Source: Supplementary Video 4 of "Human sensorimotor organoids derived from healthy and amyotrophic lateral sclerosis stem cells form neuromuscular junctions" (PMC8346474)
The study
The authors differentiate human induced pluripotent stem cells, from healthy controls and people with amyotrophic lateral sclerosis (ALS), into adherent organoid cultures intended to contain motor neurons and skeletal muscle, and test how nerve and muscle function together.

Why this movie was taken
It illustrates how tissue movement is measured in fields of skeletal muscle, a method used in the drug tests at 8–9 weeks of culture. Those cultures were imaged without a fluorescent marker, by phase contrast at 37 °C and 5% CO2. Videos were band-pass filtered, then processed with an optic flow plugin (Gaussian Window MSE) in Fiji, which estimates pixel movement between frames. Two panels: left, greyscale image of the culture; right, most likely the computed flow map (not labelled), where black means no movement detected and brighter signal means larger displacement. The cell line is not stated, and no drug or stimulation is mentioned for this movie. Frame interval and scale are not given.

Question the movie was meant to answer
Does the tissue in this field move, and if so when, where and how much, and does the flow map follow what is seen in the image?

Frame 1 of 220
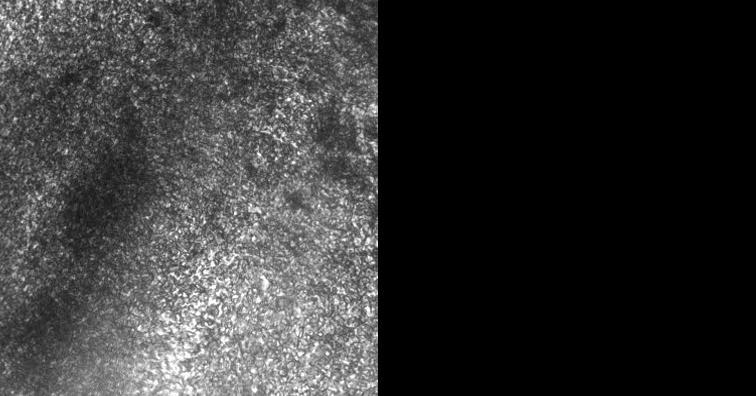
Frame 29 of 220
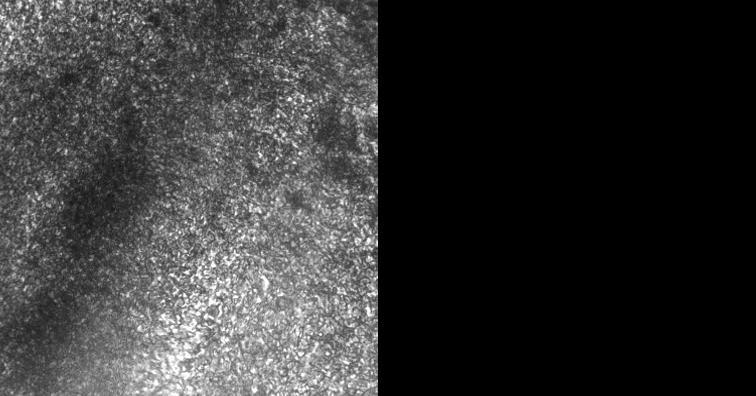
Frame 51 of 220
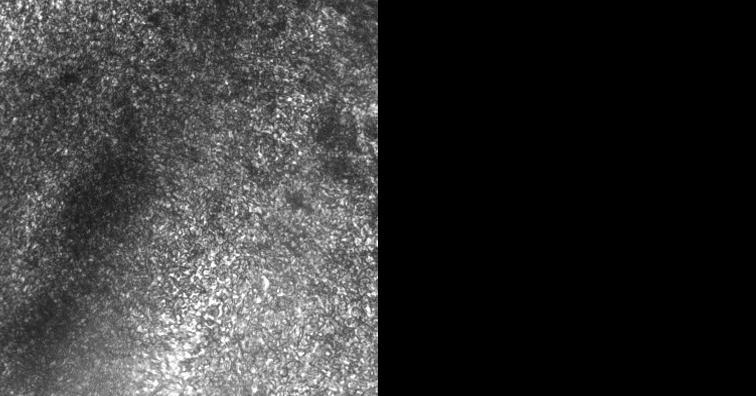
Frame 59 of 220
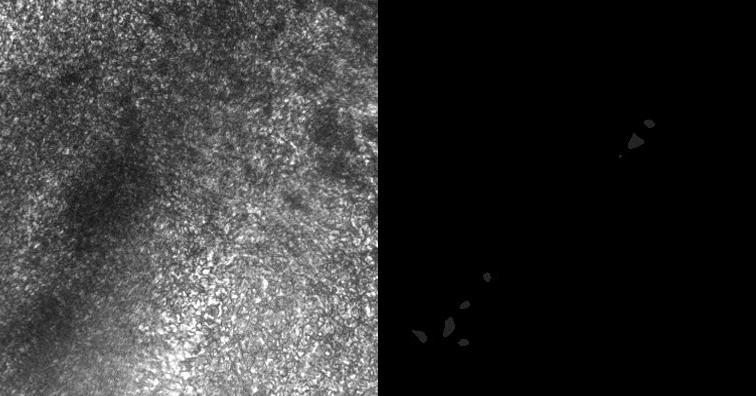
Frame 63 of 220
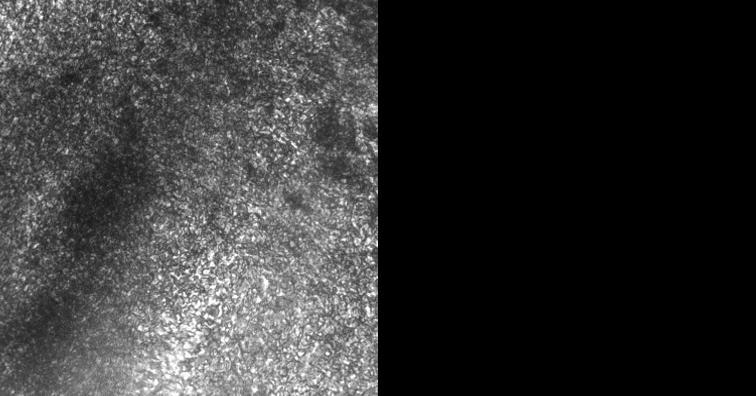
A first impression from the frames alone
Contractions may alternate: long gap then large, short gap then small. Seen: onsets near frames 52, 94, 163 and 205 give gaps of about 43, 68 and 42 frames, and shortening of about 5, 4, 5 and 4%. The opening outward creep, just under 1% of the spacing, resembles a recoil tail with about a fifth of its shortening left. The third recoil reached that level about 10-13 frames after onset. Inference: an unrecorded contraction may have begun about 10 frames before the movie, making the gap before the first recorded contraction about 60 frames. The gaps would then run long, short, long, short, with size following the preceding gap. This could reflect incomplete recovery of calcium stores, transmitter release or network excitability after a short rest, or a burst generator that alternates. With four events, chance is a serious alternative.

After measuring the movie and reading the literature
Four uneven twitches, no proven alternating rhythm
Lab-grown muscle twitches four times in the movie with uneven gaps and sizes, but four twitches cannot show a long-short alternation and longer traces in the paper's supplement show none, only a weak hint that twitches after longer rests are larger.

The test this claim needs, a long time-stamped record from this site, is not available. What can be said rests on four contractions here and on the paper's own longer traces from sites it does not link to this movie.

The muscle contracts four times. Two regions either side of a still zone pull together along one axis and recoil slowly. Onsets at frames 52, 95, 163 and 205 give gaps of 43, 68 and 42 frames; peak shortening is 5.9, 4.7, 5.7 and 4.5%. The first reader's numbers are about right.

The opening creep is also what the reader guessed. Its field matches the contraction pattern (0.94) and the later recoils (0.92-0.96), with little whole-field shift. Aligning it to recoils 1-3 places an unseen onset 11-13 frames before the file, or 11-18 by a looser criterion. The first gap, near 62-65 frames, is inferred.

The alternation is not supported. Contraction 1 is large only by a single-frame second pull; its plateau, 0.90 of the mean pattern, is below contraction 2, and by the next-highest frames only a third of upper-right windows rank it above contraction 2, though 82% of lower-left windows do. Steps in the recoils suggest missing frames (inference). Four values alternate by chance 42% of the time, three gaps 67%.

I digitised six traces of Supplementary Fig. 7, 86-124 events depending on the merging rule and threshold. Gap lag-1 r is -0.12 to 0.04, every interval spanning zero. The order seen in this movie appears in 5-12% of four-event windows, against 7% by chance. Individual traces vary: one of 11 events has lag-1 -0.62, the largest has up to +0.34.

One result goes partly for the reader. Size tends to rise with preceding gap: r is 0.21-0.26 in seven of eight settings and 0.11 in the other, with lower confidence limits at about zero. The settings reuse the same data, the figure is coarse, movement per frame is not shortening, and misread relaxation spikes could contribute. I rate real rest dependence at about 27%.

That rule is already published for other systems: preceding interval predicts burst length in cortical cultures (PMC3240185) and a short rest shortens the next tadpole swim episode (PMC4635428). Videos 1-3 hold no usable series. Cause is untested here; nerve dependence comes from the paper's drug tests.

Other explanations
1. Size partly follows rest, without alternation (about 27%). For: r 0.21-0.26 in 7 of 8 settings; contraction 3, after the longest recorded gap, exceeds 4 and usually 2. Against: 0.11 in the eighth setting; CI lower bounds sit at zero and the eight settings reuse the same data; no single trace is significant in the first run; contraction 1 plateaus at 0.90 after an inferred 62-65 frame rest. Relaxation spikes read as separate small events could produce part of it (not excluded).
2. True alternating generator (about 3%). For: order in this movie. Against: gap lag-1 r near zero pooled, and movie-like windows at chance; one of the four gaps is inferred.
3. Size differences from doublets or summed motor units. For: the step at frame 56, also in the flow map at 56-57. Against: clear in 1 of 4 contractions only. Compatible with the best reading.
4. Sampling: contractions rise in 2-3 frames and some frames may be missing, so peak sizes carry error. Does not explain 43 vs 68 frames.
5. Opening creep as stage or focus settling: rejected.

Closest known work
PMC3240185 (opened), nearest: in cortical cultures the preceding interval best predicts network burst length. Same rest-then-size idea; differs in tissue and readout, no muscle, no alternation.
PMC4635428 (opened, find-passages): in Xenopus tadpoles a second swim episode 5-15 s after the first is shorter, an effect attributed to a Na+ pump afterhyperpolarisation. Same direction; differs in system and in evoked pairs.
PMC8346474 (source, opened): same assay and longer traces; no interval-size analysis in passages read.
PMC7198714 (opened, find-passages): irregular intrinsic spiking drives bursts in spinal slice cultures; no muscle.
PMC13337066 (opened, find-passages): neuromuscular organoids, contraction strength and frequency; no gap-size sequence in passages read.
Left as new: only a weak, unproven hint of rest-dependent contraction size in human sensorimotor organoids.

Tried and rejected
Opening creep as drift or focus: rejected. Exact repeated frames in the main movie: none, frame differences never reach zero. First tracking script failed on a function argument. A median-field size for contraction 1 was rechecked by lobe and measure. My first filing used five digitised traces and called the gap-size relation weaker than it is; adding the botulinum baseline and more merging rules gave a consistent weak positive value. Videos 1-3: no usable series. Literature searches for alternation in neuromuscular cultures found nothing direct.

